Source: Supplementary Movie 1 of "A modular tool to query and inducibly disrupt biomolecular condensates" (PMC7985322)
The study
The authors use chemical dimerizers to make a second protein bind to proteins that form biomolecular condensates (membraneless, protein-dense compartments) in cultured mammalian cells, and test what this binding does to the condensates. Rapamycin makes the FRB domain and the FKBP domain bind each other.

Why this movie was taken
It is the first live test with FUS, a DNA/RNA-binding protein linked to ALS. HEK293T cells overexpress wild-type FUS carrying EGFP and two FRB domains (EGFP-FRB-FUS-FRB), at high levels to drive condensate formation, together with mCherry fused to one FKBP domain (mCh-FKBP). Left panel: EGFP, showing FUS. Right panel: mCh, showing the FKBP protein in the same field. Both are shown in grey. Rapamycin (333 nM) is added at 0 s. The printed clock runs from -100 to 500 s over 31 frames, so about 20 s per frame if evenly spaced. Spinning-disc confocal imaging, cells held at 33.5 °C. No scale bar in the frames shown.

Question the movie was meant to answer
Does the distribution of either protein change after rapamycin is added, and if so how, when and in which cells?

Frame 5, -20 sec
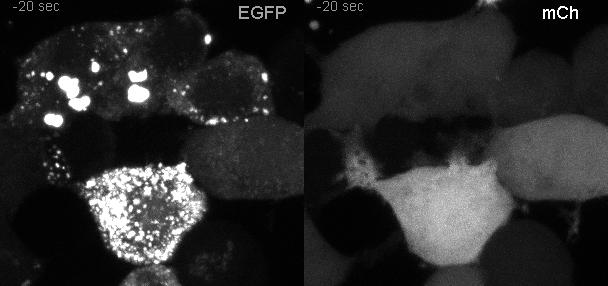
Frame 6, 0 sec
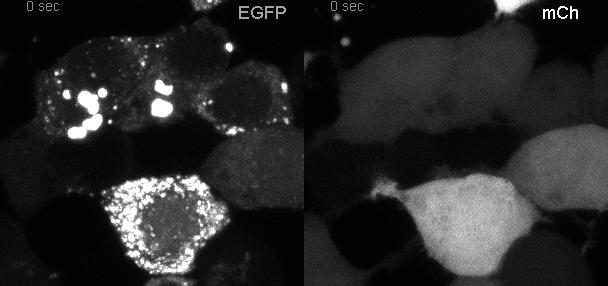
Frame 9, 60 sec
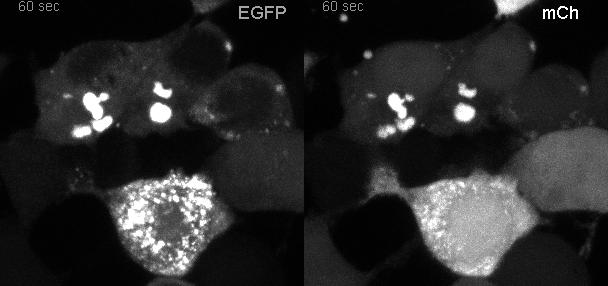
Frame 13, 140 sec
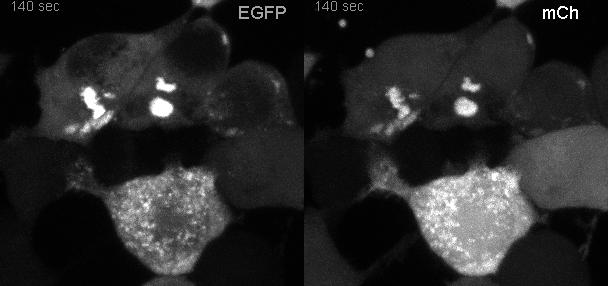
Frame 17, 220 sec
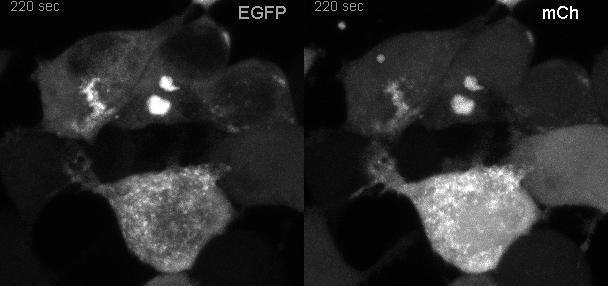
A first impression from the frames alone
Condensates in one cell dissolve in sequence. In the left upper cell, the lower bodies dim and break up from about 80 s, while the neighbouring upper bodies keep saturated cores to about 140-180 s (seen in frames). They share one cytoplasm and had all loaded mCh-FKBP by 60 s, so a cell-wide shortage of drug or partner does not easily explain the order. Each body may have its own resistance, set by thickness, age, cross-linking or RNA content (inference). This separates condensate identity from cell identity more cleanly than comparing two cells.

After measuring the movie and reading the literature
Protein clumps in one cell dissolve in order
In one cell, two lower clumps of the protein FUS break up about a minute before a larger upper clump, but once all have dimmed to the same brightness they fade at similar rates, so a larger or brighter start can explain the delay and differing inner resistance is not shown.

What cannot be tested comes first: the starting FUS density is clipped, only one plane is shown, and age, RNA and mobility are not measured. The cause of the order is therefore untested, and it is seen in one cell.

The order itself is there. Both lower bodies lose half of their saturated area by 64 and 87 s, the two lobes of the upper body by about 160 s. mCherry agrees: a level of 65 grey above cytoplasm, well below clipping, is reached at 149 and 155 s below and at 234-256 s above. Drift is under half a pixel per frame by then.

The bodies were not equally loaded. At 20 s the lower two had gained 13.9 and 19.6 grey levels of mCherry, the others in that cell about 4, and cytoplasm patches at most 7.5 (visible). Yet early loading does not explain the order. Over five bodies it does not predict dissolution (rho -0.30); the smallest body goes first without it, and a body in the next cell with some early gain persists.

A matched-brightness test is more telling. From 150 to 75 grey, EGFP takes 71-89 s in all four large lobes; mCherry, 54-89 s. The upper body is late but then not clearly slower. A greater starting amount would do this (inference). Area points the same way, rho 0.90 over five bodies but p 0.083, and one small body outlasts a larger one. Uniform surface retreat fails.

The white upper cores mislead. Fig. 1b boxes this body, and its trace drops from about 580 to 103 units by 140 s (by eye). A pixel match puts the display ceiling near a fifth of the start, though an LL-edge box fits about as well, so this rests on the figure image and is inference.

In Movie 2, 3 of 3 bodies under 25 px vanish while two above 500 px keep 79-93% of area; the size relation weakens at other thresholds, and one 82 px body outlasts a 231 px one. Intrinsic differences stay possible.

The paper shows both fields (Fig. 1b, Supplementary Fig. 1a) and relates disruption to dense/dilute ratio per cell, without timing bodies within a cell. Stepwise loss of large stress granules is known. I judge this a real, ordinary unevenness. Unclipped, fast 3D imaging of many bodies, matched for amount and loading, would decide.

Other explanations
- Earlier partner arrival at the lower bodies, as the main cause: about 15%. For: 2 of 2 lower bodies load first. Against: over five bodies the 20 s rise does not predict dissolution (rho -0.30, p 0.68) and half-loading time does so only weakly (0.80, p 0.13); sL dissolves first without early loading; LR rises more than LL yet goes later; in the next cell ML rises +8.5 yet persists; the lead is about 5-15 s, the gap about a minute or more.
- Peripheral position: not supported. By eye the lower bodies are at the margin, but the distance measured on a mask that merges neighbouring cells separates LL (26 px) and not LR (42) from UP (47).
- Intrinsic resistance per body (age, cross-linking, RNA): about 17%. For: size fails as a strict rule in both FUS movies; an intrinsic lag is not excluded. Against: later decay of the large lobes is similar.
- Focus or z-movement: about 8%. For: bodies change spacing at 0 s, single plane. Against: later drift below 0.5 px, and cytoplasmic EGFP rises 36 to 63 as bodies fade.
- Display artefact with no real order: about 5%. Against: clip-independent mCh times keep the order.
- FRET loss: the paper's dark-mCherry control argues against it.

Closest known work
- PMC7985322 (source, opened): nearest. Same bodies and experiment; says condensates disrupt less at high dense/dilute ratio, cell by cell. Left as new: the timing order among bodies of one cell, with similar later decay.
- PMC5014549 (opened at passages): large stress granules break into foci, then clear. Same: stepwise fragmentation. Differs: G3BP1, no dimerizer, order within a granule.
- PMC9860449 (opened at passages): Kapβ2 reduces number, area and mean size of FUS:RNA droplets in vitro. Differs: end point, no per-droplet timing in the passages read.
- PMC12479745 (opening of abstract only): FUS condensates age in vitro; a lead for the intrinsic rival.

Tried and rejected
- Equal loading premise: contradicted at 20 and 40 s.
- My own first reading that earlier loading drives the order: weakened by rho -0.30 over five bodies and by sL, LR and ML.
- Size by uniform surface retreat: fails. Strict size rule: fails in both FUS movies.
- Edge position: not shown by measurement.
- EGFP core intensity as density: clipped.
- Identifying the Fig. 1b box by trace fit alone: not decisive; spurious small-body and LL-edge boxes also score. The figure image places it.
- Unregistered fixed box: misses the flat plateau.

